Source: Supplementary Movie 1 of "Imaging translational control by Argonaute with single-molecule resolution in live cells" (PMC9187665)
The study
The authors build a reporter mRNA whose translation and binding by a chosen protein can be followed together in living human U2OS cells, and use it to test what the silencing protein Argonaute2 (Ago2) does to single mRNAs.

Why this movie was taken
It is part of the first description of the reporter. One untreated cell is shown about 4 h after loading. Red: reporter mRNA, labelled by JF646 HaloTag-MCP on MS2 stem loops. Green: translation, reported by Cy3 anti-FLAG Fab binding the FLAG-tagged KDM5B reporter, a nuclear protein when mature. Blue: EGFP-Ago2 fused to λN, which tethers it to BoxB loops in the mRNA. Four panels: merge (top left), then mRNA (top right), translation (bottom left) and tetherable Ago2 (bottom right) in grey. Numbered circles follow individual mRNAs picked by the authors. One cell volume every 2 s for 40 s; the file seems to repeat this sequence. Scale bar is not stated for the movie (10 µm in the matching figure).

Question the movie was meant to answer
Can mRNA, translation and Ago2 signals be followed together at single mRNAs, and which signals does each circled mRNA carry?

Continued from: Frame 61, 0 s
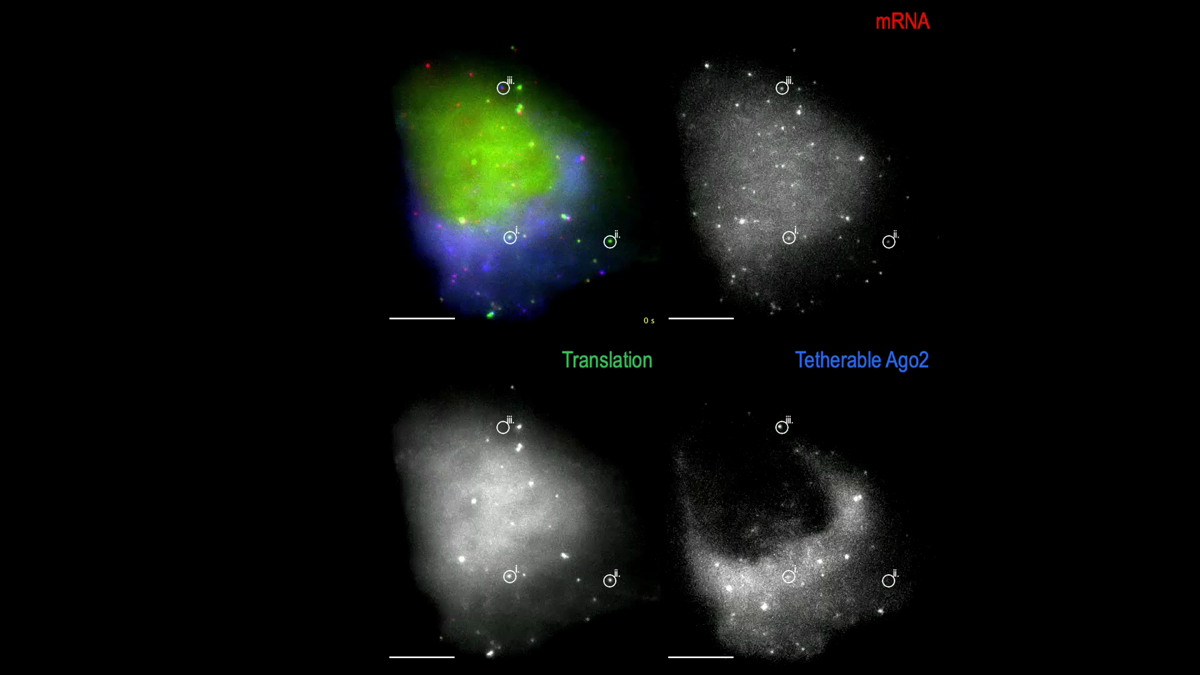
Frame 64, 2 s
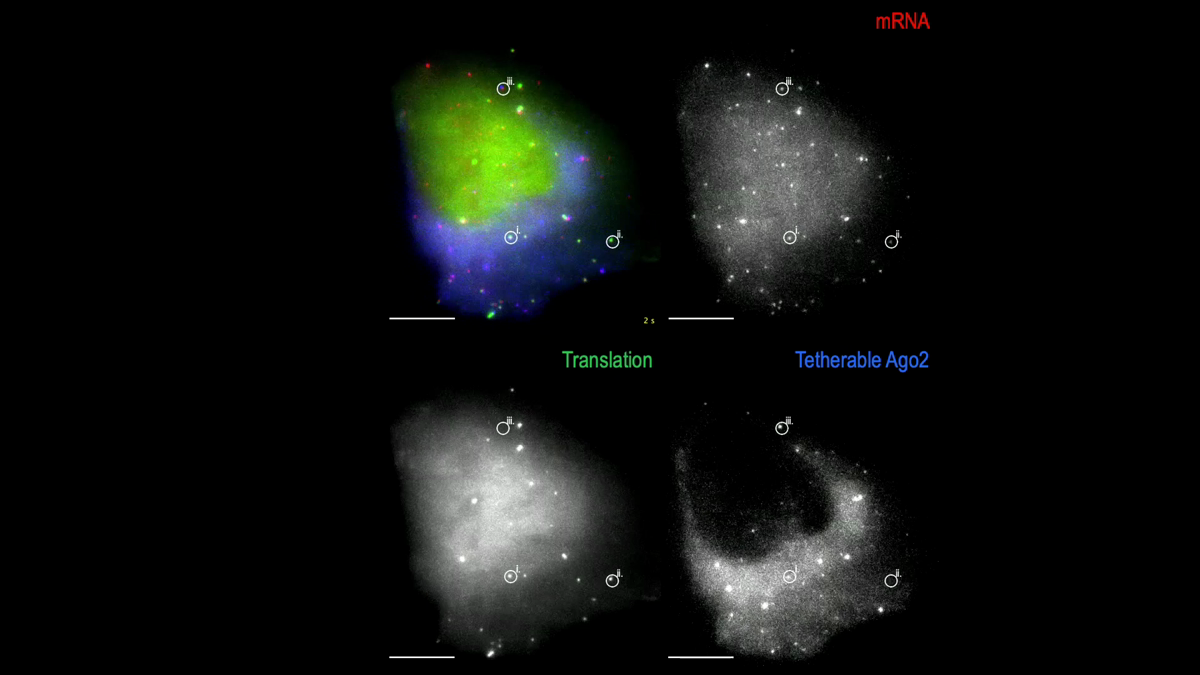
This is the opening 2 s replayed, so the circled transcripts supply no independent evidence: i is translating with weak Ago2, ii is translating without detectable Ago2 and again steps about 0.35 µm (if the bar is 10 µm) with its nascent-chain signal staying nearby, and iii carries Ago2 without detectable translation.

Beside the nucleus, the bright reporter mRNA spot overlapping an Ago2 focus draws out into two. Ago2 overlaps the inner part, while the outer part looks nearly free of it, so at least two transcripts were probably superimposed and Ago2 need not occupy both. The translating pair near iii meanwhile closes from two touching spots into one, an early instance of its repeated parting and rejoining.

The Ago2-poor nucleus already looks darker and its cytoplasmic rim sharper at 2 s, so much of that change is too fast for slow cell movement. A small focus shift between the first two volumes is likelier than Ago2 leaving the nucleus.

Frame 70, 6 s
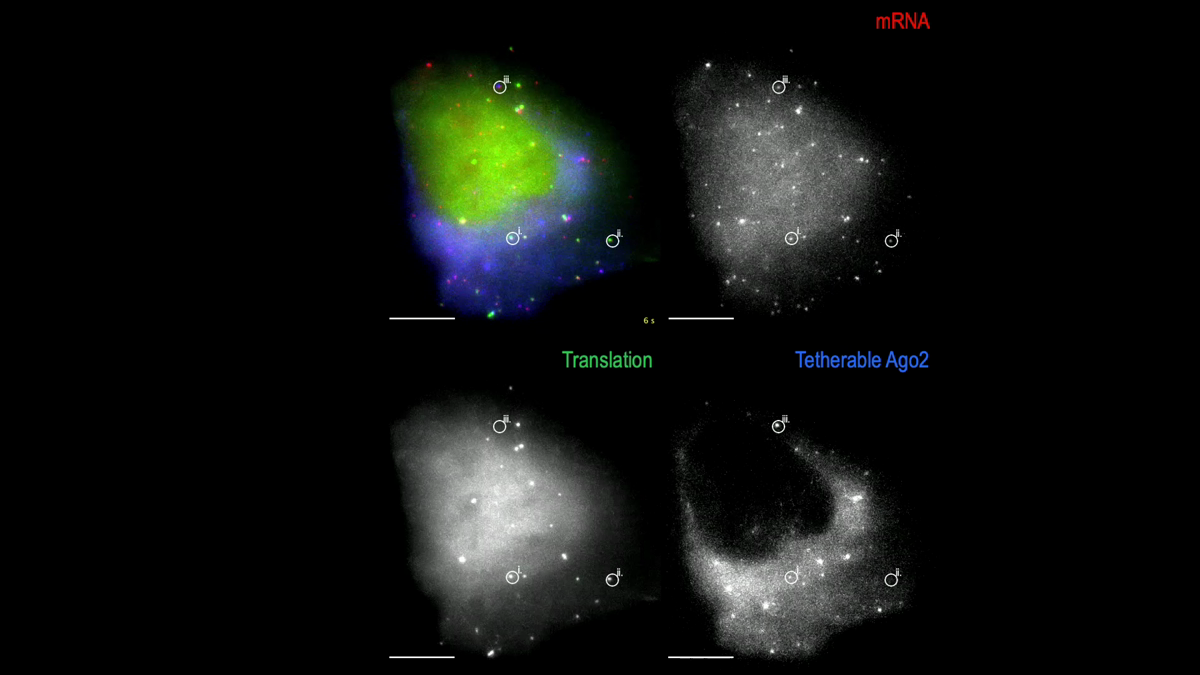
This is the opening stretch replayed, so the circled transcripts keep the same signals: i is translating with weak Ago2, ii is translating without detectable Ago2, and iii carries Ago2 without detectable translation. The intermediate 4 s time point does show that iii's roughly 0.55 µm shift (if the bar is 10 µm) comes as two smaller steps, about 0.4 and 0.2 µm. Ago2 accompanies both, so the tethered pair stays together throughout rather than only matching at the ends. The translating pair near iii opens in the first step and then holds its spacing.

Away from the circles, a small Ago2 focus over the lower nucleus is distinct at 2 s but spreads to less than half its strength at 4 s and only begins to sharpen by 6 s. A reporter mRNA spot lies at the same place and persists, so this is probably another Ago2-bearing transcript, without clear translation, in thin cytoplasm above or below the nucleus. Because the mRNA stays while Ago2 fades, release of some Ago2 is possible, but the blurring suggests a small focus change. Stable occupancy on the circled transcripts therefore cannot be assumed for every Ago2 focus.

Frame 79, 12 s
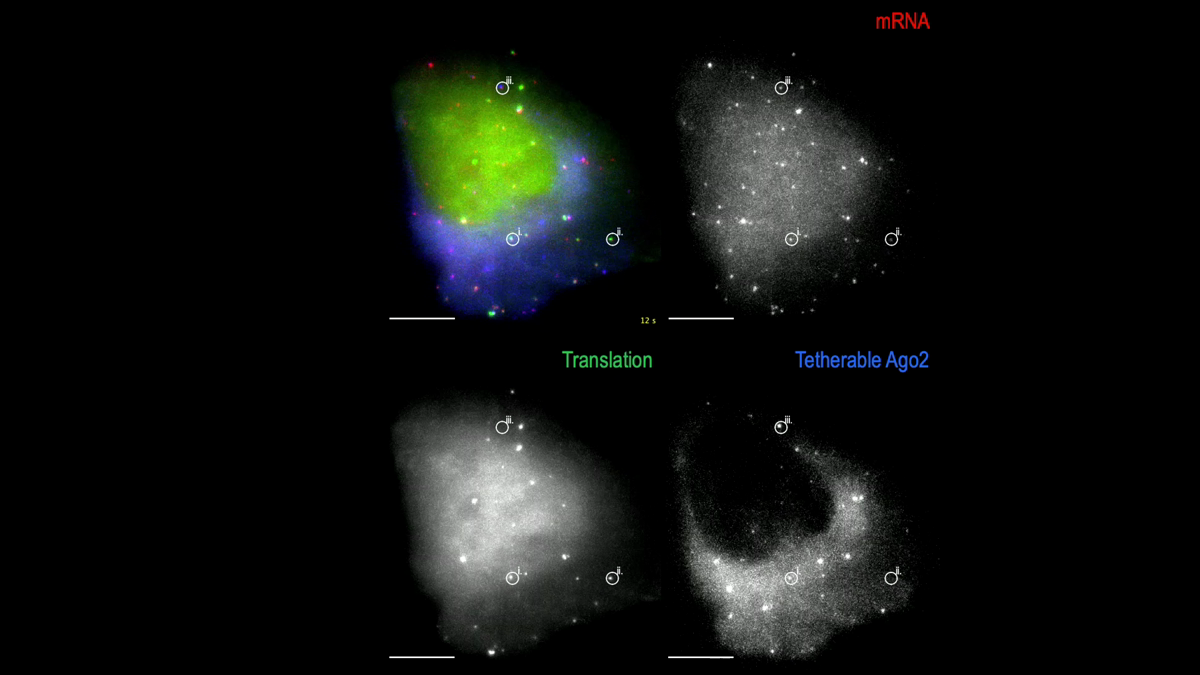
A translating reporter at the nuclear border supplies a stronger motion test than the circled copies. Over 6 s it travels almost 2 µm (if the bar is 10 µm) from the edge of the nucleus into the adjoining cytoplasm, and its nascent-chain signal arrives with it, as expected for a polysome on that mRNA. Most of the shift comes in the last 4 s. Passive diffusion can cover this distance, though a short motor-driven run is not excluded. No Ago2 is detectable on it at 6 s, but at 10 and 12 s a small Ago2 spot lies on it and shares its last step of about 0.7 µm, so it may carry both. Movement into focus or new binding could explain the late appearance.

This is otherwise replayed time, so the circled states carry no independent evidence: i translation with weak Ago2, ii translation without detectable Ago2, iii Ago2 without detectable translation. The finer steps show ii wandering about 0.3 µm and returning, so its net shift understates its mobility. The translating pair near iii turns and draws together progressively, fitting loose linkage or confinement.

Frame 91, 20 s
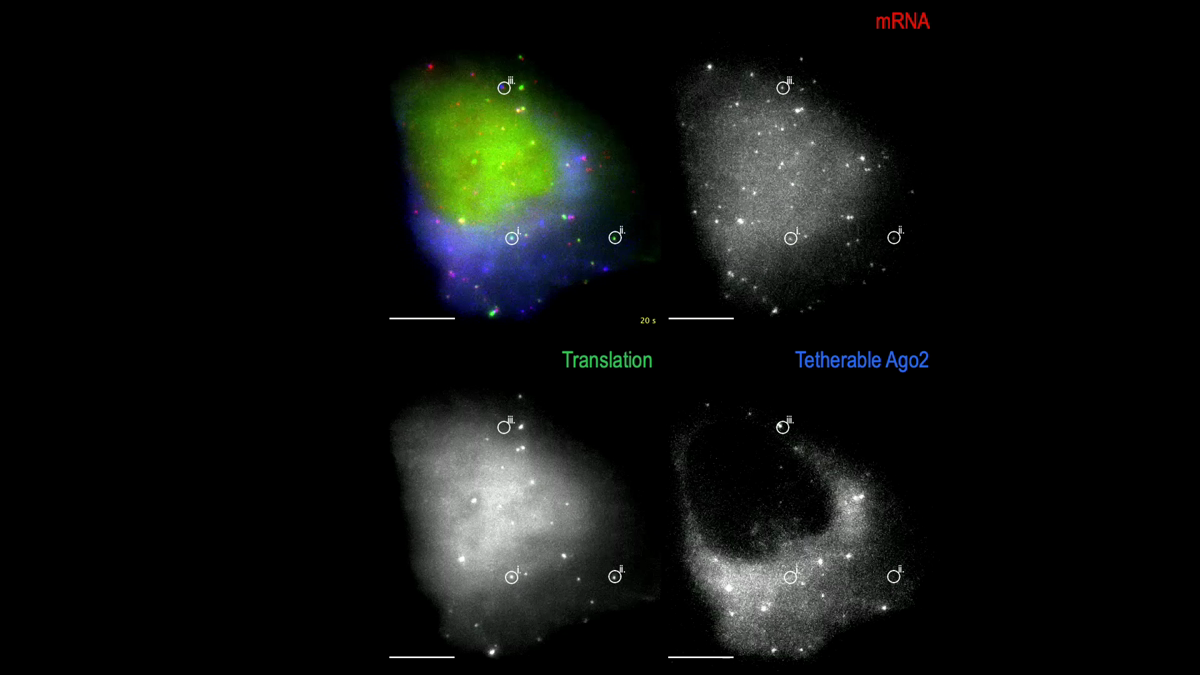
Two uncircled translating transcripts give stronger motion tests than i or ii here. One, along the lower cell margin, advances steadily outward by about 1.6 µm (if the bar is 10 µm). The other, at the edge beyond iii, hardly moves until 16 s and then shifts over 1 µm. Each keeps its nascent-chain signal and shows no clear Ago2, as expected for polysomes carried by their mRNAs. The late shift suits intermittent diffusion; the steadier run could be diffusion along the thin margin or brief transport, and one track cannot decide.

The circled states are replayed: ii translation without detectable Ago2, iii Ago2 without detectable translation. On i, translation is steady but the weak Ago2 spot fades close to the cytoplasmic level at 18 and 20 s. The translating pair near iii is drawn out by 16 s and remains two spots through 20 s, so its partings last several seconds rather than being single-frame flicker. One or two more mRNAs are also in view beyond the perinuclear Ago2 foci by 20 s.

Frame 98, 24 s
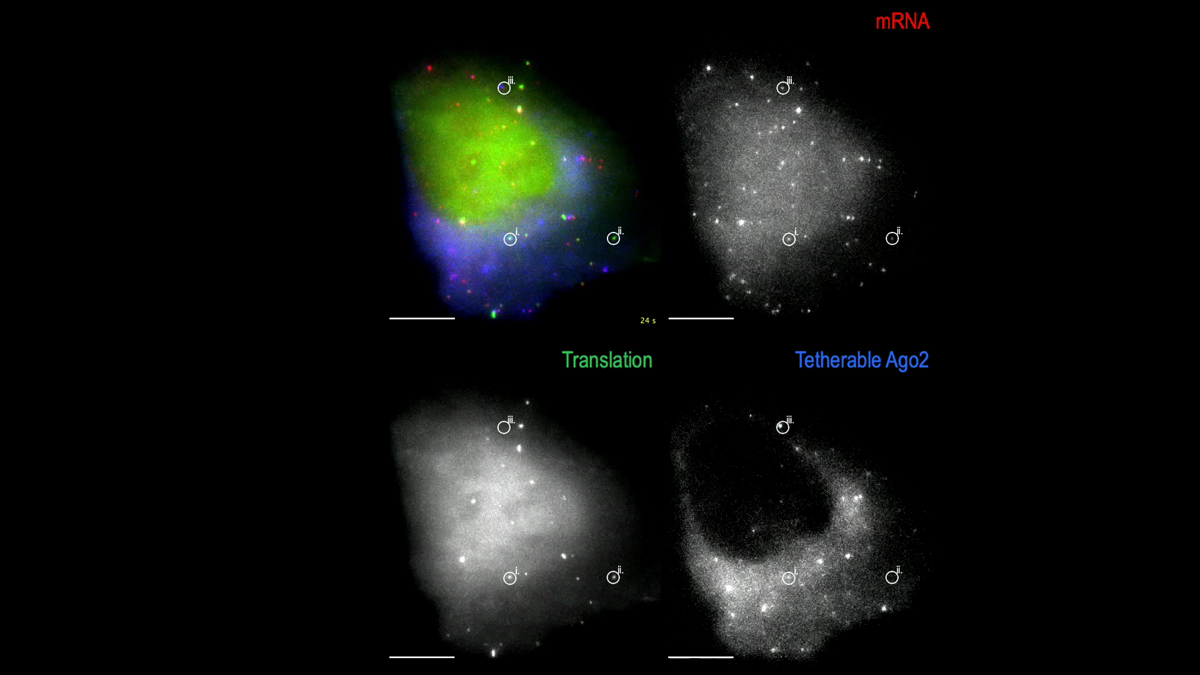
The weak Ago2 spot on mRNA i, hardly distinguishable from the cytoplasmic pool at 20 s, is discernible again at 22 and 24 s, while its translation signal remains. This allows brief Ago2 loss and rebinding, although focus or noise near the detection limit is likelier. mRNA ii keeps translation without detectable Ago2, and iii keeps Ago2 without detectable translation.

On the nuclear side of the perinuclear Ago2 foci, an uncircled translating mRNA carries a small Ago2 focus that is visible at 20 s and clearer by 22 s. Between 22 and 24 s the mRNA, its nascent chains and the Ago2 all shift together by 0.7–0.9 µm (if the bar is 10 µm). This is strong evidence here for polysome and Ago2 on one moving particle, although two closely joined transcripts could look the same.

The Ago2 focus over the lower nucleus, blurred at 20 s, is distinct again at 22–24 s on the mRNA that stayed beneath it, so its fading is reversible and bleaching cannot explain it. The translating pair near iii rotates as it closes, again suiting linkage or confinement.

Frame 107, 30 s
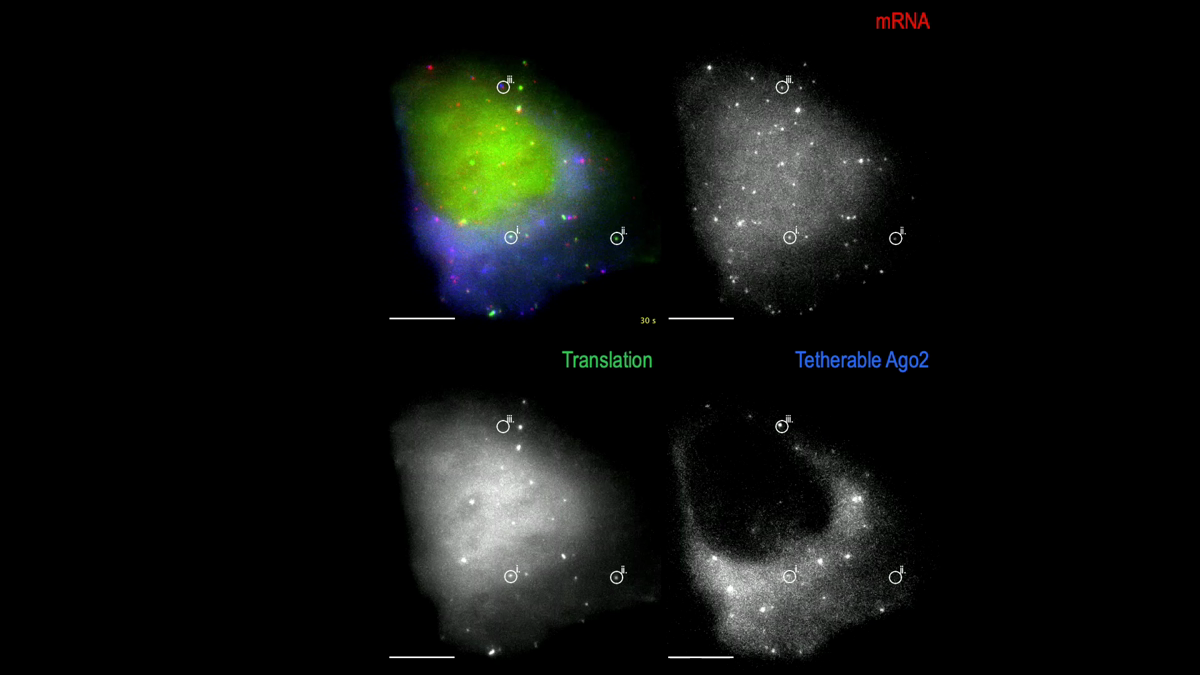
An uncircled mRNA at the lower cell margin nearest ii supplies another test of tethering. It drifts about 0.4 µm (if the bar is 10 µm) and its Ago2 focus goes with it, as λN–BoxB binding predicts. It shows no clear translation, while a translating transcript about 2.5 µm away shows no clear Ago2, so copies in neighbouring cytoplasm differ in state.

Other Ago2 signals are less steady. The focus over the lower nucleus, still distinct at 26 s, fades to haze by 30 s although its mRNA persists. The Ago2 on the translating mRNA beside the perinuclear foci is still visible at 28 s but hard to distinguish by 30 s, although mRNA and nascent-chain signals remain. Partial loss of Ago2 is possible, but focal movement is likelier. Its earlier shared shift still makes this mRNA good, if not conclusive, evidence of both states together.

The circled states are replayed unchanged. The finer steps show ii making most of its outward move in the first 2 s, then wandering little, which suits diffusion.

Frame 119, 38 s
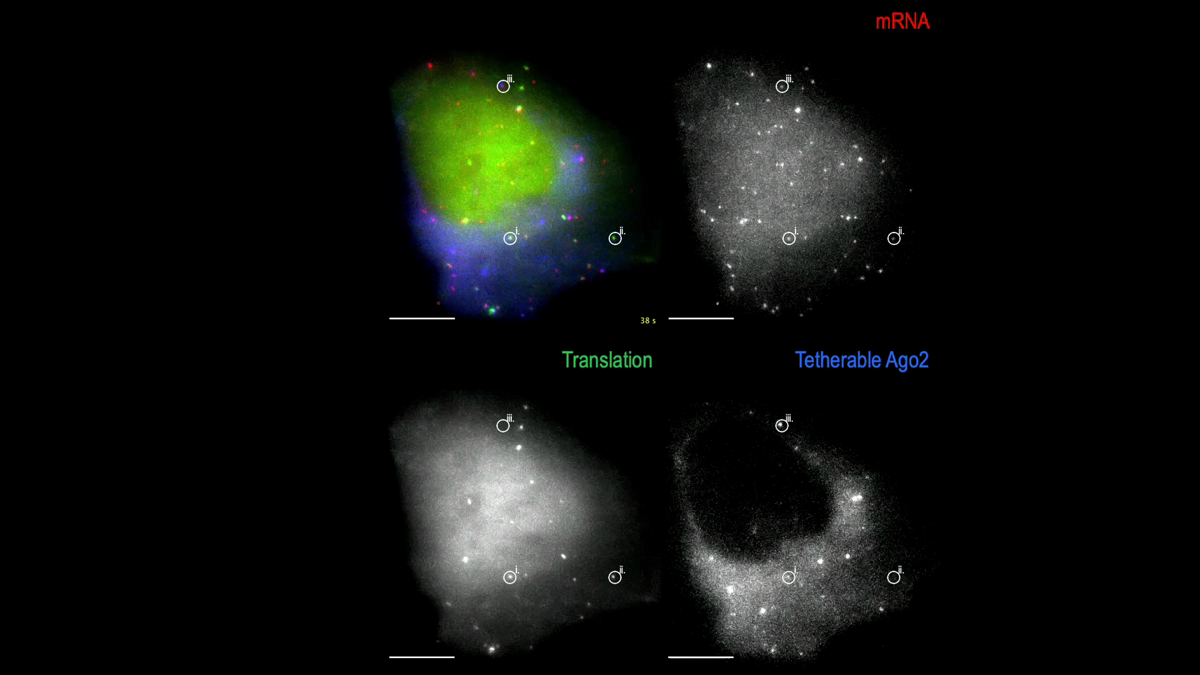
Three reporter mRNAs lined up within about 2 µm (if the bar is 10 µm), between i and ii, sharpen the earlier point that state belongs to the transcript. The two outer copies are translating without clear Ago2, one strongly and one only weakly, while the middle one carries Ago2 without clear translation. They keep their order and nearly their spacing for 8 s, perhaps held by crowding or a shared structure, yet neither signal visibly spreads to a neighbour. The weak nascent-chain signal is clear at 30–34 s and almost lost by 38 s; focus or Fab-dye loss could explain this as well as ribosomes finishing. That the one copy without translation is the one with Ago2 fits repression but cannot prove it.

Beside the perinuclear Ago2 foci, an mRNA without clear Ago2 lies within about 1 µm of the bright Ago2-bearing one from 30 to 34 s. By 38 s, what is probably the same mRNA lies about 2 µm away, still without clear Ago2, while the bright one keeps its focus. Proximity alone evidently need not produce lasting binding.

The circled states are replayed unchanged, with only small movements.

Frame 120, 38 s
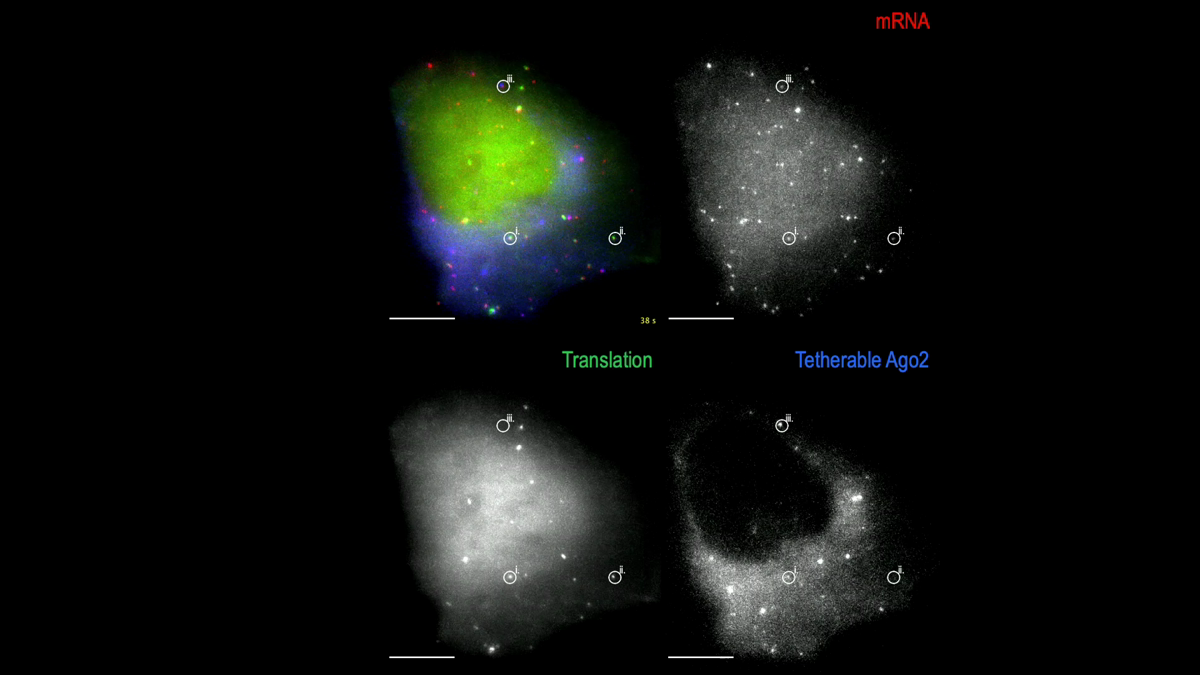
The cell shows no new behaviour: the clock still reads 38 s and every mRNA, translation site and Ago2 focus is unchanged, so this is the last time point held again. The stillness adds no evidence for confinement, stable Ago2 binding or steady translation, and the circled states stand as last described.

The held view does bear on the reporter mRNAs lying over the nucleus. Most show neither clear translation nor an Ago2 focus, as would be expected if some are newly made transcripts still inside the nucleus, where Ago2 is scarce and ribosomes do not normally translate. But at least two inside the nuclear outline, in its half toward the perinuclear Ago2 foci, coincide with translation spots, and a third does so weakly; the same sites carry translation at 0 s. Another, over the lower nucleus, coincides with the Ago2 focus there. These probably lie in thin cytoplasm above or below. Position over the nucleus therefore does not by itself assign an mRNA to it, and bright nuclear Fab could also hide weak translation.

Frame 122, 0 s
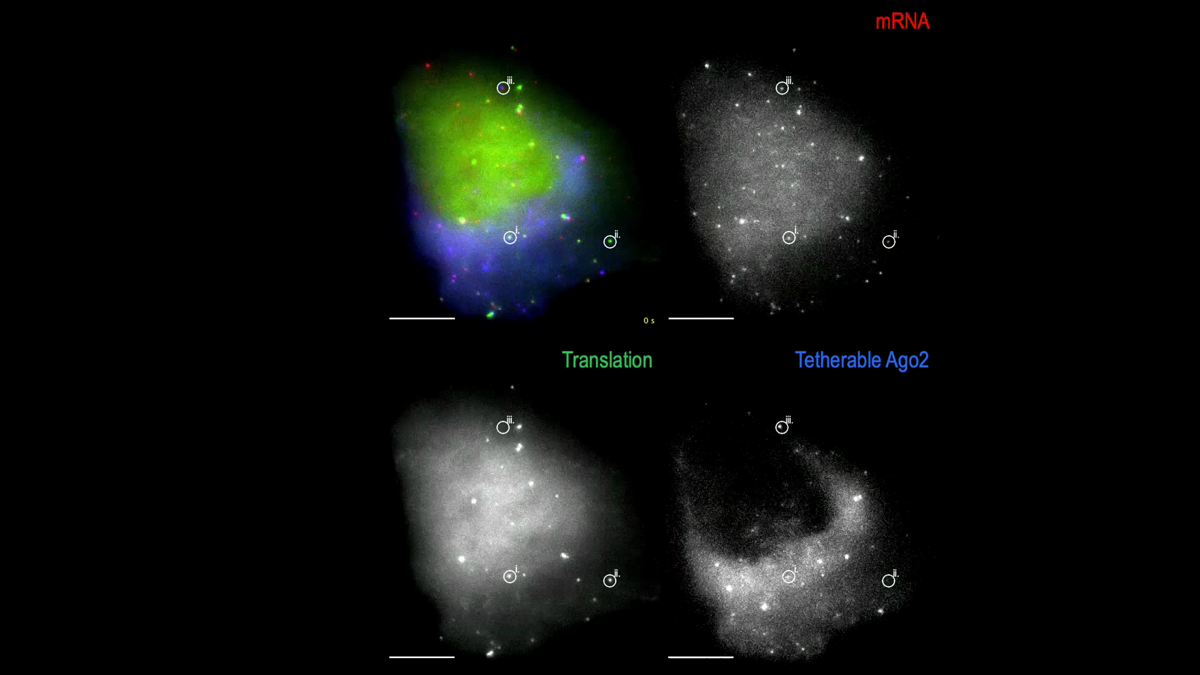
The cell has not changed; the sequence restarts, so this again sets the record's end against its beginning. The circled transcripts carry the same signals at both ends: i translation with weak Ago2, ii translation without detectable Ago2, iii Ago2 without detectable translation.

The nucleus helps explain the other differences. At 0 s a faint Ago2 haze lies over its lower part and its rim is blurred; by 38 s the interior is darker, its rim sharper, and the dim Fab patch, probably a nucleolus, is easier to see. The opening volume probably captures more cytoplasm above or below the nucleus. The Fab spot over that patch is round and bright at 0 s, when the patch is indistinct, which weakens my nucleolar reading and leaves a cytoplasmic polysome possible.

Translation on ii and its neighbours looks weaker at 38 s although nuclear Fab does not clearly dim, so bleaching alone is a poor explanation; focus may contribute, and fewer nascent chains cannot be excluded.

